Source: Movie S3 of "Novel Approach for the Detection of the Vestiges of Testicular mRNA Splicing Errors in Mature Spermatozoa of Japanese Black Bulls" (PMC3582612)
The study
The authors examine messenger RNA for ADCY10, an enzyme that makes cAMP, a regulator of sperm motility. They use bull testes and mature sperm, ask whether RNA fragments left in sperm can be used to study splicing in the testis, and also score sperm motility for each bull.

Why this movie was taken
It is a motility recording for one animal, bull #6, made immediately after thawing and before any washing. The ejaculate had been diluted in egg yolk-Tris-citrate extender, with glycerol as cryoprotectant, and frozen in 0.5-mL straws for artificial insemination. A companion movie shows bull #1. Sperm were filmed on a heated stage at 38.5°C under a bright-field microscope with a CCD camera and DVD recorder. No stain or fluorescent marker is described; contrast is bright-field only. It is a single field with black side borders. No clock or scale bar is visible in the frames seen, and frame interval and scale are not stated.

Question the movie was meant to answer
How do this bull's sperm move just after thawing, both in flagellar beating and in forward progression?

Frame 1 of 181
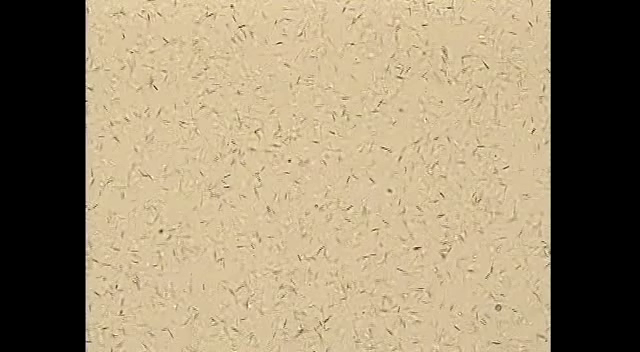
Each bull sperm is a flattened head carrying condensed DNA, a midpiece packed with mitochondria, and a long flagellum. Dynein motors, fuelled by ATP from mitochondria and glycolysis, slide the flagellum's microtubule doublets past one another to bend it, and the travelling bends push the cell forward. From other work, bicarbonate and calcium stimulate ADCY10 to make cAMP, which activates protein kinase A and raises beating. Freezing and thawing can damage membranes, mitochondria and axonemes, so this recording asks how many of bull #6's sperm still beat, and how many turn beating into forward travel.

The sperm form a dense, mostly dispersed suspension with no common heading, so no shared flow or alignment is evident. Many appear as short dark rods and others as pale, faint shapes; probably these are flat heads seen edge-on versus face-on or out of focus, a difference that rolling would make flicker. Streaked, comb-like outlines on some cells hint that they moved during the exposure, but one frame cannot separate swimming from beating in place, and the flagella are barely resolved. The few round bodies are probably yolk globules or other extender particles, useful as passive references for drift.

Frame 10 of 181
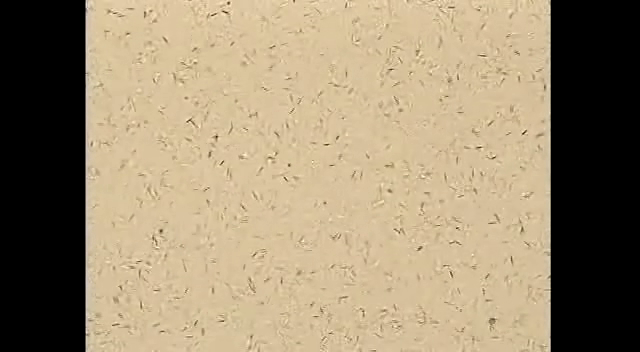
Many of bull #6's sperm are swimming, not just beating in place. Across this interval most heads are replaced by others in new positions and orientations, and the pattern does not shift as a whole. Bulk flow would carry neighbours together, so the cells' own flagella are the likelier cause. This fits axonemes that still have ATP after thawing, though individual tracks are too crowded to follow and progressive sperm cannot be counted.

One dark elongated body, probably a sperm, stays in place but tilts from frame to frame. Its head may be stuck to the glass while its flagellum turns it, or passing sperm may be pushing it.

The large round body holds still, then shifts abruptly when a dark sperm is beside it, so sperm probably shove it. It is therefore a poor drift reference, contrary to my first note. Small dark specks stay fixed, but may be stuck to glass or optics. The apparent loss of pale cells is probably video smoothing.

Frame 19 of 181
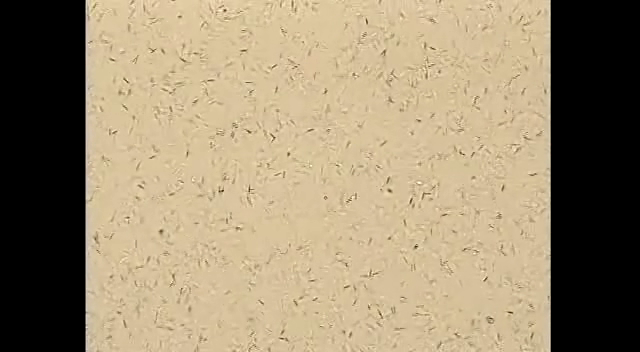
Bull #6's sperm keep up vigorous, unsynchronised swimming, with no sign of slowing or of gathering into a shared direction. Some dark heads can be matched over one or two consecutive frames, moving less than a head length, but most cannot be matched across the whole interval. Cells therefore probably differ in speed, although video compression can hold a slow-looking head in place. Mixed speeds would be expected if thawed cells differ in membrane damage or ATP supply, but neither is measured here.

The dark elongated body still rocks with almost no net travel. That favours a tethered or obstructed sperm, though passing neighbours could still be nudging it.

The round body loses the dark extension seen beside it and ends as a cleaner ring nearly in place, as if a sperm touching it had moved off.

The comb-like outlines are better explained by interlaced video, which records a head at two slightly different moments. They show rapid displacement, not flagellar beat shape.

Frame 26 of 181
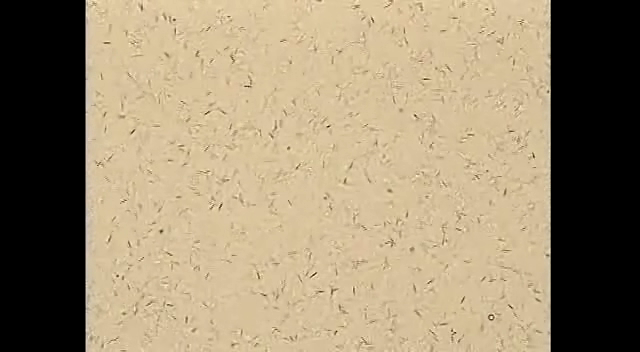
Bull #6's sperm keep swimming briskly in all directions. Most heads again change position within a frame or two, while the ring-shaped body stays nearly in place, which still argues against bulk flow and for thrust from each cell's own flagellum. No slowing or shared heading appears, so ATP supply in the motile cells is probably holding up over this short span.

The dark elongated body offers the clearest new clue. It stays anchored and tilts more steeply, then thins and greys, and in the last picture alone it is a paler, rounder patch, displaced by only a fraction of its length. A flat bull sperm head would look like this if it rolled from edge-on toward face-on, so this hints at a tethered or obstructed sperm turned by its own tail. One picture cannot show that the change lasts; a nudge from a neighbour, a shift out of focus or tumbling debris could look similar, and no flagellum is resolved.

The ring now moves very little despite passing sperm, so they do not constantly shove it.

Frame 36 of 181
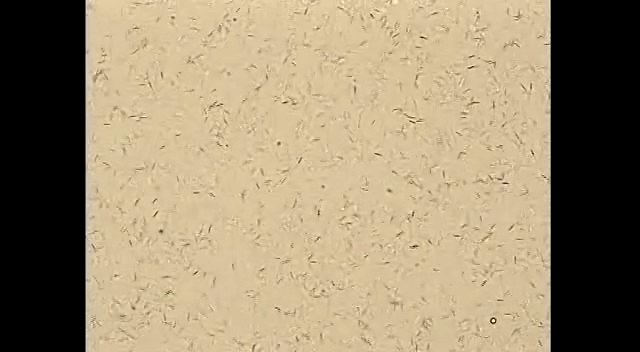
Bull #6's sperm are still swimming briskly with no shared heading, and nothing suggests that beating is fading. Most heads cannot be matched from one picture to the next, although one pair lying end to end in an arch keeps its place briefly before vanishing, again suggesting mixed speeds.

The anchored body turns dark again in the very next picture and keeps rocking at its site to the end of the interval, once splitting into a double outline as it shifts quickly. Its paling was therefore a brief turn, not a lasting change. Repeated tilting in place fits a sperm held at one point and turned by its own flagellum, though debris rocked by stirred fluid is not excluded.

One dark speck creeps steadily sideways, the ring-shaped body shifts slightly the opposite way, and other specks, probably stuck to glass or optics, stay put. A single current should not carry loose particles in opposing directions, so beating flagella probably stir the fluid locally, though particles at different depths could ride different weak currents. The ring is briefly split into combed outlines, so it probably moves in quick jolts.

My earlier statement that the small specks stay fixed was too broad: at least one is mobile.

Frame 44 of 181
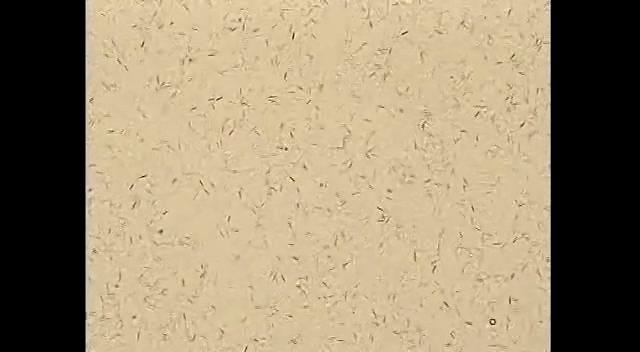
Bull #6's sperm keep swimming hard and independently, with no sign of fading or shared heading, so their dyneins probably still have ATP to work with. Within the crowd, several dark heads crowd together and briefly cross in a star-like tangle, which is gone a frame or so later without leaving a lasting clump. That looks more like swimming paths intersecting or overlapping in depth than heads sticking together.

The rocking body fades at the start of the interval: within about three pictures it becomes a pale oval, then a faint patch, and is lost. If it is a sperm, it has probably rolled face-on, left focus or broken free. Its last positions stay at the old site, so swimming away is not actually seen.

The ring-shaped body now jiggles sideways and part of the way back, briefly blurring as it moves, while a dark speck elsewhere stays fixed, probably on glass or optics. This reversal supports the idea of sperm jostling the ring or stirring fluid around it, rather than a steady current. Individual flagellar beats and long tracks remain unresolved, so forward progression still cannot be scored.

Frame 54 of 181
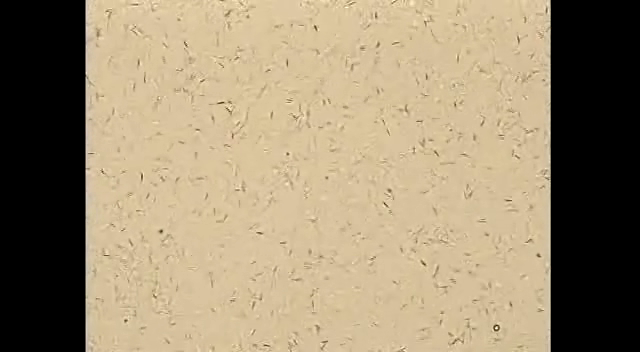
Bull #6's sperm keep swimming vigorously and independently, with most heads changing position between successive pictures and no sign of fading. A minority look slower: one dark rod keeps a similar place and tilt over several pictures and ends only slightly displaced. It may be a poorly progressive or obstructed cell, perhaps with thaw damage, though in this crowd a newcomer could have replaced it.

The ring-shaped body now travels about its own diameter mostly in one direction, with split outlines showing quick movement along the way. My last note leaned on its reversal to favour jostling; this sustained travel leaves room for a weak local current. However, a small dark speck across the field seems to creep roughly the opposite way while another stays fixed, so one uniform flow still fits poorly. Flagella stirring the fluid and bumping particles remain the likelier cause, although the tails themselves are unresolved.

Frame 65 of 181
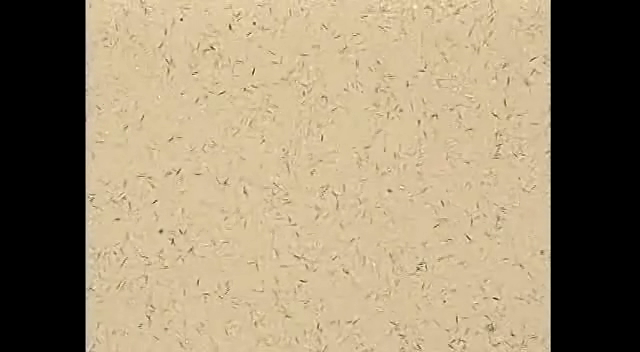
Bull #6's sperm are still swimming briskly and independently, with most heads changing place and angle between successive pictures and no sign of fading. Motile cells therefore probably still make enough ATP to drive their dyneins, though cAMP and ATP are not measured here.

The ring-shaped body gives the closest look at what this beating does to its surroundings. After its earlier travel it nearly stops, turns paler and then sharp again, perhaps shifting in depth, although video smoothing could mimic this. It then slips back slightly as its outline breaks up, and finally dark, head-like marks crowd over it. Sperm are probably colliding with it or stirring the fluid around it, but cells passing at another depth could look the same.

The halt and partial return weaken the idea of a steady local current, which I left open last time. Two small specks elsewhere also seem to creep in different directions while another stays fixed, again more like local stirring than uniform flow.

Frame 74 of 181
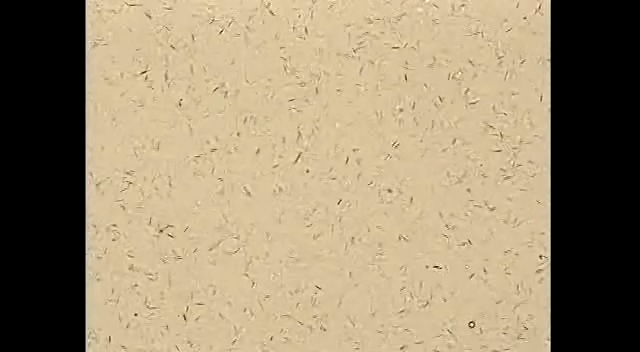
Bull #6's sperm keep swimming vigorously and independently, and their thrust is probably what moves the ring-shaped body now. The dark, head-like marks that crowded it clear away as it travels roughly three of its own diameters, fastest at first, with split outlines marking quick steps, and then nearly stops. At this small scale, viscosity leaves almost no coasting, so a particle should halt soon after the push or stirring ends. This sequence fits contact with sperm better than a steady current, although the contact itself is not resolved.

Meanwhile, a dark tangle not far from the ring creeps the opposite way, changing tilt and ending as a compact dark rod. It is probably a slow or obstructed sperm, perhaps turned by its own flagellum, but successive cells could be replacing one another in this crowd. Dark specks elsewhere hold their places, again arguing against flow across the field. No loss of activity appears.

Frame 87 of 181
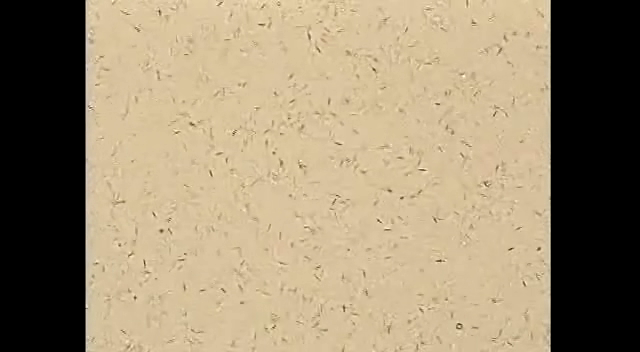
Bull #6's sperm keep swimming independently and briskly, with most heads changing position and angle between successive pictures, so there is no sign that beating is failing.

The compact dark rod near the ring now stands out as a probable non-progressive cell. It keeps nearly the same place and tilt throughout, creeping less than its own length while neighbours turn over. That persistence favours one sperm over a succession of newcomers. Its steady tilt gives little sign of a tail turning it, so it may be immotile, perhaps through thaw damage, although its flagellum is unresolved. A dark speck farther along seems to creep the same way, so the rod may partly be drifting.

The ring creeps only slightly at first, then its outline darkens and breaks up, and it slips just over one diameter sideways within about three pictures. The quick slip fits brief stirring or contact better than steady flow. However, the dark head seen against it lies on the side it moves toward, so a simple shove is not shown; being dragged along in a swimmer's flow is as likely.

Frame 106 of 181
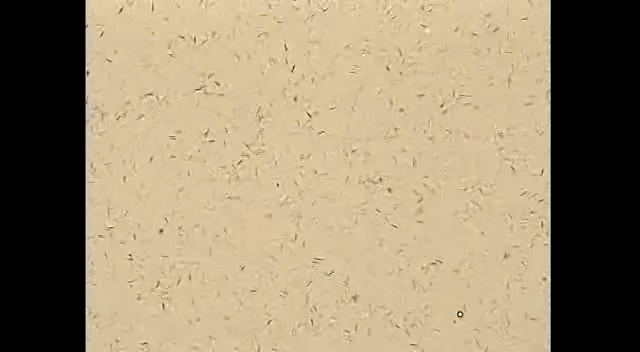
Bull #6's motile sperm still beat independently and without sign of fading, as most heads change position and angle between successive pictures.

The dark rod I thought might be immotile stays at its site throughout and begins to gather company. It remains compact and nearly level, creeping less than its own length. A second head stands against one end for a couple of pictures, and near the close another lies alongside it. This strengthens the reading of one non-progressive cell, stuck or thaw-damaged. Passing sperm may be catching on it, although heads crossing at another depth would look the same.

The ring-shaped body creeps about one and a half of its diameters, sideways to its last jump and mostly in small steps. A smaller round particle far from it changes from a dark spot to a pale ring, probably by shifting in depth, and drifts the same way. Slow objects across the field show no average drift, however, and a speck beyond the ring seems to creep oppositely. Local stirring by flagella therefore still fits better than a current through the whole field.

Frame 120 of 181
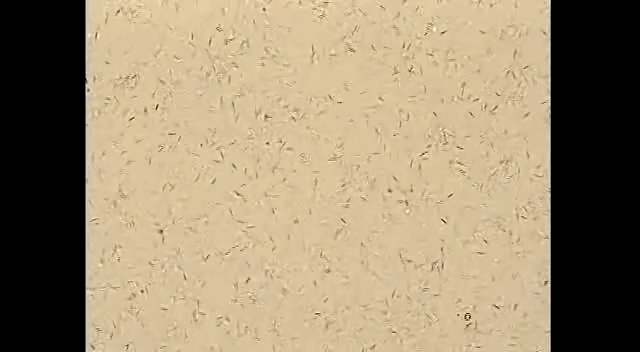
Bull #6's sperm keep swimming briskly in all directions, but dark heads now gather on the rod that has stayed near the ring-shaped body, and the group holds its site while others turn over. It changes from a star shape to a compact knot and then a fork. Several sperm may be stuck to the rod or head to head, pulling against one another with live flagella, so these cells beat without progressing. Successive cells crossing there could look similar, but the long-lived rod at the same site makes chance overlap less likely than in the earlier, brief tangle.

The ring shifts slightly and returns, then steps sideways about its own diameter over five pictures, its outline splitting. The dark group and a bright spot move the same way, and slow objects across the field share about a fifth of the step. I leaned too heavily on individual sperm collisions earlier: this shared motion favours a brief weak current. The specks that never move are probably on the glass, so the slide itself probably did not shift. The current is too small to explain the faster, differently directed swimming.

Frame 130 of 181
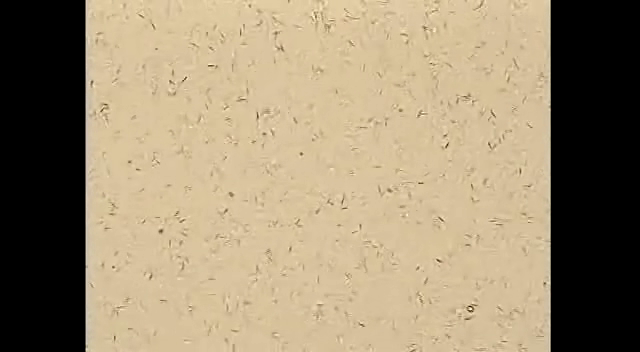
Bull #6's sperm keep swimming independently, most heads changing place and angle between successive pictures, so motile cells show no sign of losing the ATP supply their dyneins need.

One dark head stays behind. It keeps nearly the same tilt and ends less than its own length away, while its neighbours turn over. It is probably a non-progressive sperm, stuck, obstructed or thaw-damaged. Its combed outline at the end suggests a quick sideways shift, perhaps from its own tail or a passing cell, so it need not be immotile.

The dark fork pales but does not leave its site. It loosens into faint heads fanning out from one point, and in the last picture a single dark head lies there. Heads held at one point while rolling between edge-on and face-on would look like this, so sticking remains plausible, though the membership changes and newcomers could be replacing earlier cells.

The ring travels about its own diameter in uneven steps that neither the slow head nor the bright spot clearly shares. This favours local stirring or bumping over slide movement here.

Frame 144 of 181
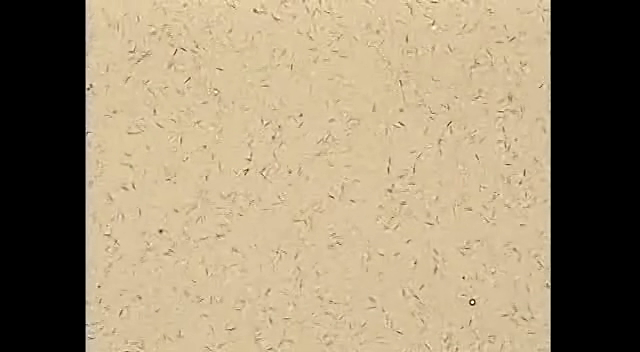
Bull #6's motile sperm keep driving themselves independently through the extender: most heads are replaced by others at new places and angles between successive pictures, with no shared heading or loss of pace. Their dyneins are therefore probably still supplied with ATP, though the flagella that would show beat quality remain unresolved.

The dark head that lagged behind last time appears to hold its place at first, then can no longer be matched securely among its neighbours. It may have rolled, left focus or swum away, so it remains only a possible non-progressive cell.

The ring-shaped body loses the dark marks around it and creeps about its own diameter, gradually rather than in jumps. Steady creep fits fluid stirring or a weak local current better than a single hard collision. A distant dark speck seems to shift slightly the opposite way while another stays fixed, so uniform flow across the field remains unlikely, although particles at different depths could move differently.

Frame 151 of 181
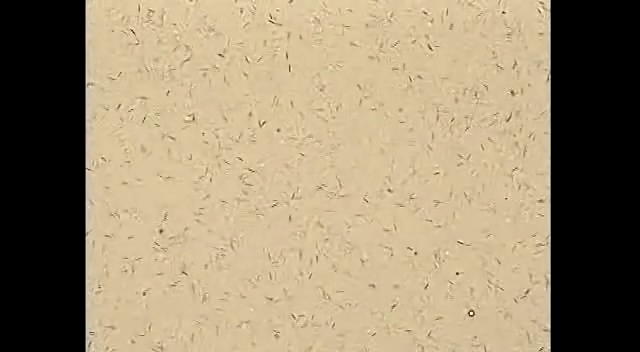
Bull #6's sperm keep swimming briskly in all directions, most heads changing place and angle between successive pictures, so ATP supply to their dyneins is probably holding. Two dark, nearly parallel heads are exceptions: they keep almost the same place and tilt through the first half, then pale. They are probably weakly progressive or stuck sperm that rolled face-on or left focus, although compression could hold a fading ghost of a departed head.

The ring-shaped body travels about one and a half diameters steadily in one direction. Its outline breaks up and a dark mark appears against it as it slips sideways; it then returns, probably after a sperm brushed it. Two nearby dark specks creep the opposite way together, while a distant one stays fixed. Such orderly opposing motion suggests weak currents at different depths or a slow circulation, with sperm contacts adding the jolts. I earlier gave bumping and local stirring too much of the credit.

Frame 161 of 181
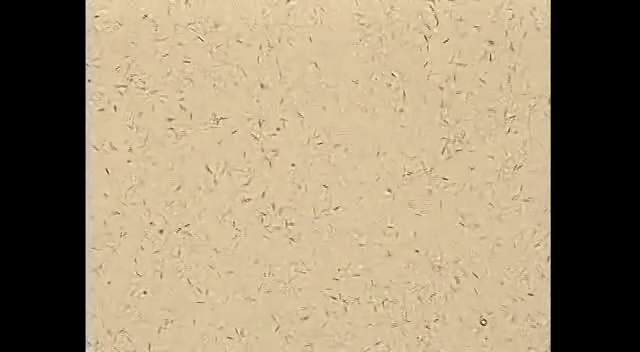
Bull #6's sperm keep swimming briskly and independently. Most heads change place and angle between successive pictures with no shared heading, so the motile cells' dyneins probably still have ATP.

Several dark heads are exceptions late in the interval. One rod, and a separate pair of short dark marks, keep nearly the same place and tilt over three or so pictures while others around them turn over. They are probably weakly progressive or obstructed sperm, perhaps with thaw damage, although compression could hold a head in place. Slow cells like these keep appearing beside fast ones, which supports a mixed population rather than a general loss of motility.

The ring-shaped body travels about two diameters in one direction, its outline doubling at the fastest stage before it slows. Of the two dark specks that crept the opposite way, one now barely moves and the other fades, so the orderly circulation I suggested last time looks less likely. A brief local current, perhaps with help from passing sperm, fits better.

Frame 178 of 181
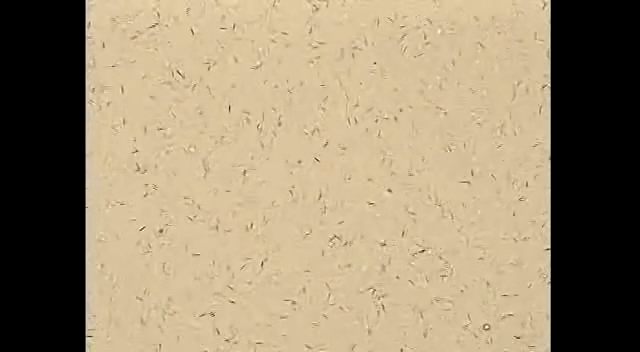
Bull #6's sperm keep swimming vigorously and independently to almost the end of the recording, with most heads changing place and angle between successive pictures. Dyneins in the motile cells therefore probably still have ATP, although neither beat shape nor the progressive fraction can be scored.

One site holds a possible tethered sperm: a dark mark stays within about a head length over several late pictures while its tilt changes and neighbours turn over. A head stuck to the glass and swung by a live flagellum would do this, but in this crowd successive cells could too. A dark oval elsewhere never moves, and could be an immotile sperm or debris.

The ring-shaped body creeps on for just over its own diameter, then reverses, slips sideways and becomes paler, perhaps shifting in depth. Two distant specks shift in different directions while another stays fixed. That reversal weakens the single brief current I favoured last time; changing local stirring by flagella, with occasional contacts, fits better.

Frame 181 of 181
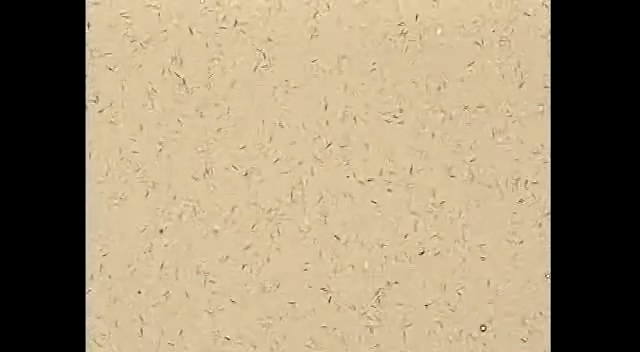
Bull #6's sperm are still swimming vigorously and independently when the recording ends: most heads are replaced at new places and angles from one picture to the next. The motile cells' dyneins therefore probably kept their ATP supply throughout this short clip.

A few cells stand apart. One dark mark beside a bright spot holds its site while turning from nearly level to a steeper, more compact shape, as a sperm stuck by its head and swung by its own tail would. Another keeps its place and slant while neighbours turn over, so it is probably obstructed or weakly progressive; overlapping arrivals could mimic either. The dark oval still never moves.

A dark head comes end-on almost to the rim of the ring-shaped body. The ring, still at that moment, then elongates and creeps about half its diameter, its rim darkening, probably through a small change of depth. It does not move away from the head, so a close pass is seen but a shove is not shown.

Overall, the movie supports vigorous post-thaw motility in many cells, mixed with some non-progressive ones. It cannot give flagellar beat shape, the progressive percentage or any link to ADCY10.

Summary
Each bull sperm swims when dynein motors spend ATP to slide microtubule doublets and bend the flagellum; from other work, ADCY10-made cAMP raises this beating [PMC9452739]. Times are frame numbers, because the frame interval is not stated; the first three frames repeat one image.

In bull #6's thawed, unwashed semen, sperm form a dense suspension with no common heading. About 38% of dark heads, above chance, still have a head within a third of a head length one frame later, 12% after three frames and about 2% after ten. This turnover is steady from start to end, so motile cells probably keep their ATP supply. A minority stay put. A dark body rocks in place over frames 1–36, pale for one picture at frame 26, then fades by 39. A tangle near the ring becomes a rod by 74; the rod holds its site, is joined by other heads around 99–120, and leaves a changing group there to about 136. A possible tethered cell turns in place at 178–181.

The ring-shaped body, probably an extender particle, wanders with stops, jumps and reversals, while some dark specks never move, probably stuck to the glass. Local stirring by flagella and brief weak currents probably contribute; contacts are possible but not shown.

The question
The movie answers the question partly. Many of bull #6's sperm swim vigorously and independently just after thawing: heads turn over throughout, in all directions, while slow objects across the field show almost no average drift. This supports active propulsion. Among the dark heads that can be resolved, only a few per cent hold their place for ten frames or more. This probably undercounts non-progressive sperm, because pale face-on or out-of-focus cells are missed; in the closer view of Movie S1 (bull #2, washed), many non-swimming sperm lie flat and pale.

In the companion movie of bull #1, heads turn over faster (26% persist one frame later, 6% after three). Bull #6's sperm may therefore swim more slowly or include more slow cells, but only if both movies share the same scale, frame rate and compression.

Flagellar beating is only inferred, because tails are barely resolved. Crowding prevents long tracks, so progressive percentage, speed and path straightness remain unknown, and nothing here links motility to ADCY10.

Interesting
1. The ring wanders: it moves one way to frame 88 and partly returns by 144 and 181. Its steps were no larger when dark heads lay close beside it, so fluid stirring may matter more than visible contact. In swimming algae, rare close encounters carry particles along [PMC4992151]. I am confident of the wandering, less of its cause. Track added beads with live, immobilised and diluted sperm; stirring should fall with motile cell number.

2. One site near the ring holds dark heads from about frame 65 to 136: tangle, rod, star, knot, fork, then a single head. A stuck or dead sperm may catch passing cells, so non-progressive need not mean immotile. Confidence is moderate that the site persists, low that the cells adhere. Film diluted sperm at high speed in phase contrast, on coated and uncoated glass.

3. Slow heads recur beside fast ones, suggesting uneven freeze–thaw damage rather than uniform loss of motility. Confidence is low, because video compression can hold heads in place. Track single cells before and after freezing, with viability and mitochondrial potential dyes, and test whether bicarbonate or a cAMP analogue rescues slow cells.

